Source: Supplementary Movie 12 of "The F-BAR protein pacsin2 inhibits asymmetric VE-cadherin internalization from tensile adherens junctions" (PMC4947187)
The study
The authors use cultured human umbilical vein endothelial cells (HUVECs) to study how cell-cell junctions built on the adhesion molecule VE-cadherin are regulated, and what the membrane-binding F-BAR protein pacsin2 does there. They focus on focal adherens junctions (FAJs): interrupted junction fragments oriented perpendicular to the cell border and connected to pulling actin bundles.

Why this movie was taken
It belongs to a set of experiments on where VE-cadherin is found inside cells relative to endosome markers. Live HUVECs express Rab4-GFP (green; marks Rab4-positive endosomes) and VE-cadherin-RFP (red; marks VE-cadherin, including at junctions). No drug treatment or knockdown is mentioned. Three panels: left, Rab4-GFP alone (grey); middle, VE-cadherin-RFP alone (grey); right, merge. Arrows drawn on the single-channel panels point out a structure to follow. Widefield time-lapse, 63x oil objective, one frame every 30 s for 32 min; printed clock is min:s. No scale bar is visible in the frames seen.

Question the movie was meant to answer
What happens to the VE-cadherin signal over time, and how does its position relate to Rab4-GFP?

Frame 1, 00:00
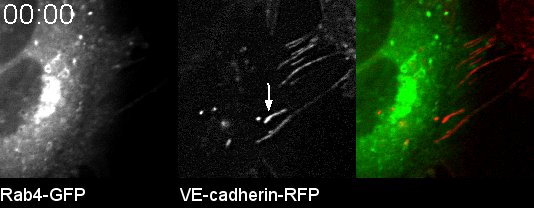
Two neighbouring endothelial cells hold each other through VE-cadherin, whose extracellular domains bind across the border while catenins link its tails to actin. Where actin bundles pull end-on, the junction breaks into focal adherens junctions. Endothelial cells also internalise VE-cadherin, and it can then be degraded or recycled. Rab4, a small GTPase on early endosomes, drives fast return of cargo to the surface, so this pairing asks whether VE-cadherin leaving a junction enters a Rab4 compartment.

At this moment the border appears to be under tension: VE-cadherin lies in long, roughly parallel streaks reaching from the neighbour toward the Rab4-GFP cell, as expected of focal adherens junctions, although actin is not labelled. The arrowed streak is thickest at its end nearer the Rab4-GFP cell's nucleus, with a separate bright spot just beyond, possibly a fragment already released. More VE-cadherin spots lie deeper in that cell. Its Rab4 sits mainly in a dense cluster beside the nucleus, with ring-shaped endosomes, one close to a tubule-like extension, and scattered vesicles. Most bright VE-cadherin spots show no obvious Rab4, though one or two near the cluster may overlap. Diffuse VE-cadherin-RFP is stronger in the neighbour, so which cell supplied these spots remains open.

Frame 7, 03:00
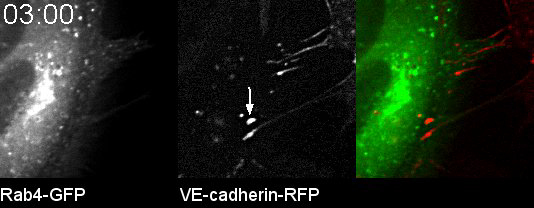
The endothelial cells are losing their grip on each other here, and VE-cadherin is gathering at the ends of the junctions nearest the Rab4-GFP cell. The arrowed streak shortens steadily from its neighbour-facing end into a compact, bright oval that moves toward the Rab4-GFP cell's nucleus, with no visible link to the neighbour by 03:00. Its companion spot keeps pace, so both probably ride the same pull. The streak below brightens at its inner end but stays tethered to the neighbour by a thin VE-cadherin thread, while several streaks higher up thin or break into spots.

Both cells are withdrawing. The Rab4-GFP cell's nucleus and Rab4 cluster move away from the border by about half the distance the oval travels, and the neighbour's visible area shrinks by roughly a third. The junctions are therefore being stretched from both sides, and actomyosin tension in either cell could be the driver; the movie does not report it. The oval shows no matching Rab4 accumulation. Whether it is internalised or still a surface cluster cannot be told; if internalised, it has not visibly entered a Rab4 compartment.

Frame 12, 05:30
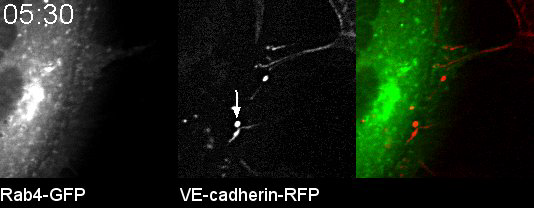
The cells are letting go one contact at a time, and the VE-cadherin clusters stay with the Rab4-GFP cell. The thread still tethering the lower cluster gives way between about 04:00 and 04:30, then shortens to a stub within a minute, as expected of a taut membrane process that has lost its anchorage. Faint Rab4-GFP ran along it at 03:00, so it was probably at least partly a retraction fibre of this cell. Higher up, another streak draws in its tail and rounds into a compact spot, repeating what the arrowed junction did. The neighbour's edge is now drawn into a point where one long streak still links the cells, probably bearing much of the remaining tension.

The arrowed cluster rounds up and moves slowly inward, but the nucleus shifts the same way, so active transport into the cell is not demonstrated. Neither it nor the newly rounded spot acquires matching Rab4; the companion's mixed signal may only reflect diffuse Rab4-GFP.

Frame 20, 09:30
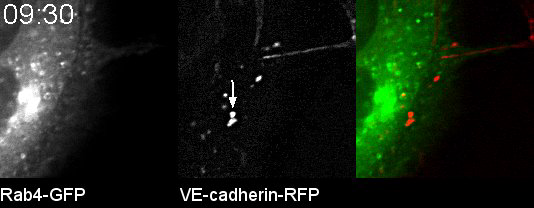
The endothelial cells keep separating, and some VE-cadherin now appears to enter Rab4 compartments. The companion spot, which used to keep pace with the arrowed cluster, draws away from it toward the Rab4 cluster. At 09:00 and 09:30 it coincides with a small Rab4 ring, so its mixed signal is no longer easily explained by diffuse Rab4-GFP. It is probably an internalised carrier meeting or maturing into an early endosome, although widefield overlap cannot exclude one lying above the other. A small fragment shed from the inner end of the last long streak by 07:00 moves inward and may also meet a Rab4 vesicle.

The arrowed and lower clusters remain without matching Rab4. The lower one loses its stub by 09:00 and contracts against its partner, consistent with the last retraction fibre being resorbed. Meanwhile the neighbour withdraws, and the remaining streak becomes one straight strand, as if carrying more tension.

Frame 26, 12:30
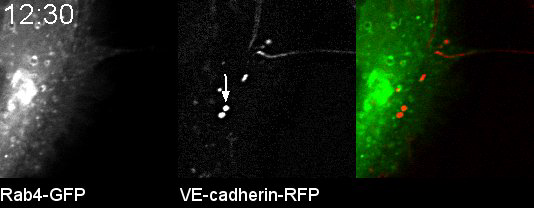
VE-cadherin shed in small pieces is now travelling with Rab4 endosomes, while the large junction remnants stay apart. The best case is the small fragment from the last long streak: it coincides with one bright Rab4 vesicle in successive frames from 09:30, and that vesicle resolves into a ring by 11:30. The fragment covers more ground toward the cell interior than the arrowed cluster, so cell withdrawal alone does not explain its movement. Such shared motion makes chance overlap unlikely and strengthens the case for internalised cargo, though not for recycling: no return to the surface is seen. The companion spot is less certain. It overlaps a Rab4 ring or patch in most frames, but often off-centre, and at 10:30 the nearest bright Rab4 lies clear of it, so it may only be touching Rab4 vesicles in passing.

The arrowed and lower clusters round into two adjoining balls, still without matching Rab4, and the rounded cluster above them has no Rab4 ring. They may be compacting surface remnants or carriers without Rab4.

The neighbour's edge leaves the field, and the last VE-cadherin strand thins and becomes curved. It has probably lost tension, reversing the rise inferred at 09:30; whether its far end is still attached cannot be seen.

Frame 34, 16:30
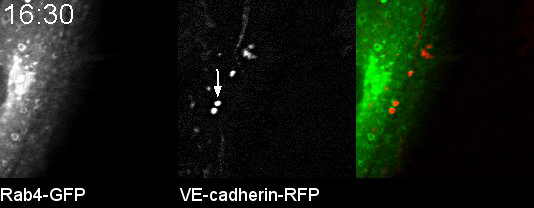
The last visible link between the cells is gone, and the Rab4-GFP cell draws its remnant back. The strand's VE-cadherin no longer reaches the edge of the field by 14:00, shortens and fades over the next two minutes, and its base crumples into an irregular clump by 16:30. This fits a slack process that has lost its far anchorage. A faint Rab4-GFP line still projects from the cell, so some of this cell's own membrane probably outlasts the VE-cadherin signal there.

The companion VE-cadherin spot lies against the edge of the dense Rab4 cluster until about 15:00, where a ring of its own cannot be resolved, and it has no distinct Rab4 by 15:30 to 16:00. Rab4 may have left as the carrier matured, or the earlier overlap may have been loose; neither recycling nor degradation is shown. The small fragment's Rab4 match also becomes weak.

The arrowed pair remains as two compact balls that move inward along with the withdrawing cell, so independent transport remains undemonstrated. Something new happens at the arrowed ball, however: from 15:30 a Rab4 spot sits against its nucleus-facing side and is still there at 16:30. It does not surround the ball, so this is contact or close approach by an endosome rather than enclosure. The lower ball and the outer remnants show no such Rab4.

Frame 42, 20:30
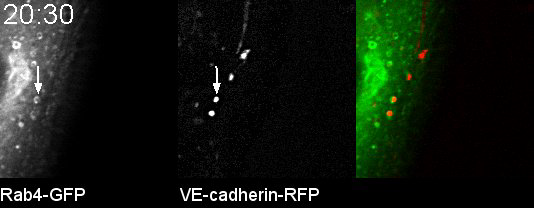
The arrowed junction remnant is now probably inside the cell, as Rab4 spreads around it. The Rab4 that was pressed against its inner side at 16:30 brightens at 17:00, extends along the ball as an arc by about 18:00, forms a clear ring by 19:00, and stays with it through 20:30. Rab4 sits on the cytosolic face of endosome membranes, so a ring around a VE-cadherin core suggests a vesicle carrying the cadherin within it. The sequence of contact, arc and ring would fit a Rab4 endosome fusing with an internalised carrier, or the carrier recruiting Rab4. Widefield overlap remains possible, but persistent matching makes chance unlikely.

The neighbouring ball gains a fainter ring from about 19:30, clearest at 20:00 and 20:30. The pair, adjoining at 16:30, also move apart to about twice their spacing. The cell's own withdrawal has nearly stopped by now and could not separate them anyway, so they are probably separate carriers. This weakens the earlier idea that they were surface remnants.

The rounded cluster above still lacks a Rab4 ring, and the last strand's clump compacts without acquiring one, so junction pieces do not gain Rab4 in synchrony. Recycling is not yet visible.

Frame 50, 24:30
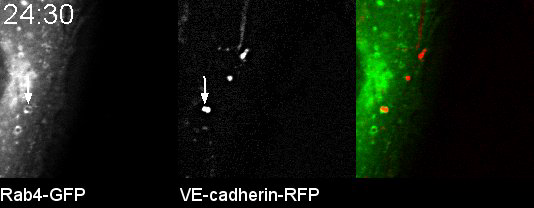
The two junction remnants now come together inside the Rab4-GFP cell, probably as endosomes docking and beginning to fuse. The arrowed VE-cadherin ball swings toward its neighbour, and they touch by 22:00, when their Rab4 rings form a figure of eight. By 24:00 Rab4 outlines what looks like one larger ring around a two-lobed VE-cadherin core, and the lobes draw closer: the pair is about twice as long as wide at 22:00 but only about one and a half times by 24:30. Early endosomes commonly fuse this way, but the lobes persist and the ring is less complete at 24:30, so tight docking, or a pair tilted out of the focal plane, remains possible.

The arrowed ball moves deeper while the rounded cluster and the last strand's clump barely shift. Cell withdrawal therefore does not explain its movement, which favours intracellular transport. Those two outer remnants still lack Rab4 rings.

The faint VE-cadherin strand that ends beside the clump has lain along this cell's margin since the start. It lies within the cell's thin Rab4-GFP rim, so it is probably a fold or another contact of this cell rather than a tether to the departed neighbour. Small VE-cadherin spots line up inward from the clump at 24:30, possibly fresh fragments. No VE-cadherin visibly returns to the surface.

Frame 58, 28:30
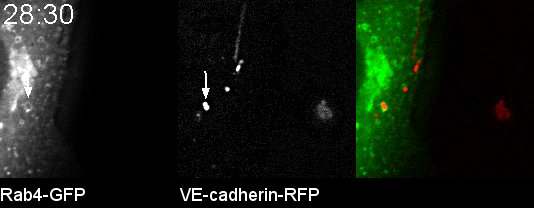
The two VE-cadherin endosomes now behave as one unit: the paired cores tumble together without separating. They turn by about 50 degrees between 26:00 and 26:30, keep turning until 27:30, then swing back by 28:30. Such back-and-forth turning looks more like jostling, or motors pulling in competing directions, than a steady rotation. Their contact is therefore firm, but both lobes and a variably complete Rab4 outline persist. That fits either stable docking or fused membrane around two dense cadherin aggregates that have not mixed. Rab4 shows no sustained loss, and no VE-cadherin visibly leaves for the surface.

The rounded cluster and the strand's clump slide by similar amounts along the cell border, still without Rab4 rings, while the pair and the perinuclear Rab4 cluster edge slightly the other way. The outer remnants are thus probably carried by margin membrane or cortex, while the pair moves with the cell interior. The marginal strand follows the clump; since it continues out of the field, sliding cannot be told from lengthening.

The cell edge beyond the pair, which had been withdrawing earlier, now spreads a thin Rab4-GFP lamella into the vacated space from about 25:30, so this cell has begun to protrude again. The hazy VE-cadherin patch appearing outside the cell at 28:00 lacks Rab4 and is probably drifting cell debris, not the neighbour returning.

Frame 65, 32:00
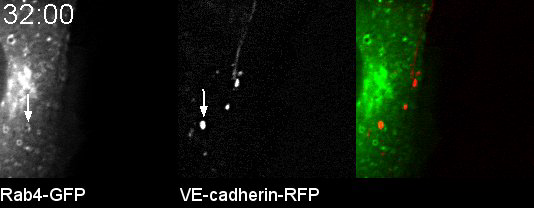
The paired VE-cadherin endosome seems to be losing its Rab4 coat. Rab4 still rings the arrowed cores through 30:00, though more thinly than at 29:30, then becomes faint and incomplete by 31:00 to 32:00. Rab4 rings elsewhere in the cell stay bright and sharp, so bleaching or a general loss of focus is unlikely. Rab4 may be leaving as the endosome matures, although a small local change in depth could look the same. The cores keep tumbling together with two lobes through 31:30 and read as a single oval only at 32:00, so an end-on view explains that shape as well as closer fusion does.

The pair, the rounded cluster, the strand's clump and the perinuclear Rab4 cluster all shift along the border in the same direction, but the Rab4 cluster moves only about half as far as the others. Cell or field movement therefore accounts for part of the pair's travel; the rest is shared with the cell margin and need not be endosome transport. The marginal strand bends, and the clump at its end frays into spots. The outer remnants still lack Rab4 rings, and the thin lamella continues to spread beyond them into the space the neighbour left.

Overall, some detached junctional VE-cadherin stays with the Rab4-GFP cell and associates with Rab4 compartments, small pieces from about 09:00 and the arrowed piece between about 15:30 and 19:00, but neither recycling nor degradation is shown.

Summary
VE-cadherin holds endothelial cells together at junctions that actin bundles can pull on. In this movie both cells withdraw, the junction comes apart contact by contact, and its VE-cadherin stays with the Rab4-GFP cell. At 00:00, long streaks resembling focal adherens junctions span the border. By 03:00 the arrowed streak has condensed into a compact cluster, and between 04:00 and 04:30 a neighbouring tether gives way. The last strand to the neighbour shortens and fades between 14:00 and 16:30, and the Rab4-GFP cell then almost stops withdrawing. Small fragments meet Rab4 vesicles from about 09:00. A Rab4 spot presses against the arrowed cluster from 15:30, spreads into an arc by about 18:00 and a clear ring by 19:00; its partner gains a fainter ring by about 20:00. The two touch by 22:00, then tumble back and forth as one unit, probably docked or partly fused endosomes, and their Rab4 becomes faint by 31:00 to 32:00. Two outer remnants never gain a clear Rab4 ring. From about 25:30 the Rab4-GFP cell spreads a thin lamella into the vacated space.

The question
The movie answers this partly. VE-cadherin leaves the junction as large pieces that round up, move inward and, in some cases, become associated with Rab4. The arrowed cluster has no Rab4 above its surroundings until 15:00, is touched by it from 15:30, ringed from about 18:00 to 19:00 until about 30:00, and only weakly matched at 32:00. A Rab4 ring around a VE-cadherin core, persisting while the pair moves and turns, supports internalisation into a Rab4-positive endosome. Widefield imaging cannot prove enclosure. The match is selective and late: most bright VE-cadherin is Rab4-free early on, and the outer remnants stay so. Rab4 marks a rapid recycling route, but neither recycling nor degradation is shown.

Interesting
First, the Rab4-GFP cell keeps the junction pieces, which may therefore include the neighbour's VE-cadherin and membrane. Such trans-endocytosis, with whole VE-cadherin pulled into the adjacent cell, is known between endothelial cells, and only a small subset of the recipient's Rab5 endosomes carried it [PMC3946293]. Retention is clear here; the source is unknown. Mixing cells that express differently tagged VE-cadherin, with a membrane marker and electron microscopy, would test this.

Second, Rab4 arrives unevenly: small fragments from about 09:00, the arrowed pair between 15:30 and 20:00, and the outer remnants without a ring. Size, or lingering attachment to the surface, might delay uptake. I am confident of the order here, but not of the cause, with so few pieces. A surface-quenchable or pH-sensitive VE-cadherin tag, imaged confocally with Rab5, would time internalisation.

Third, the paired cores stay two-lobed for minutes inside a shared Rab4 outline, which later fades while other Rab4 rings stay bright. The cadherin may remain as dense aggregates in fused membrane, maturing away from Rab4. Confidence is moderate for pairing, low for fusion and maturation. Super-resolution imaging, photobleaching, and Rab7 or Rab11 markers would distinguish these.

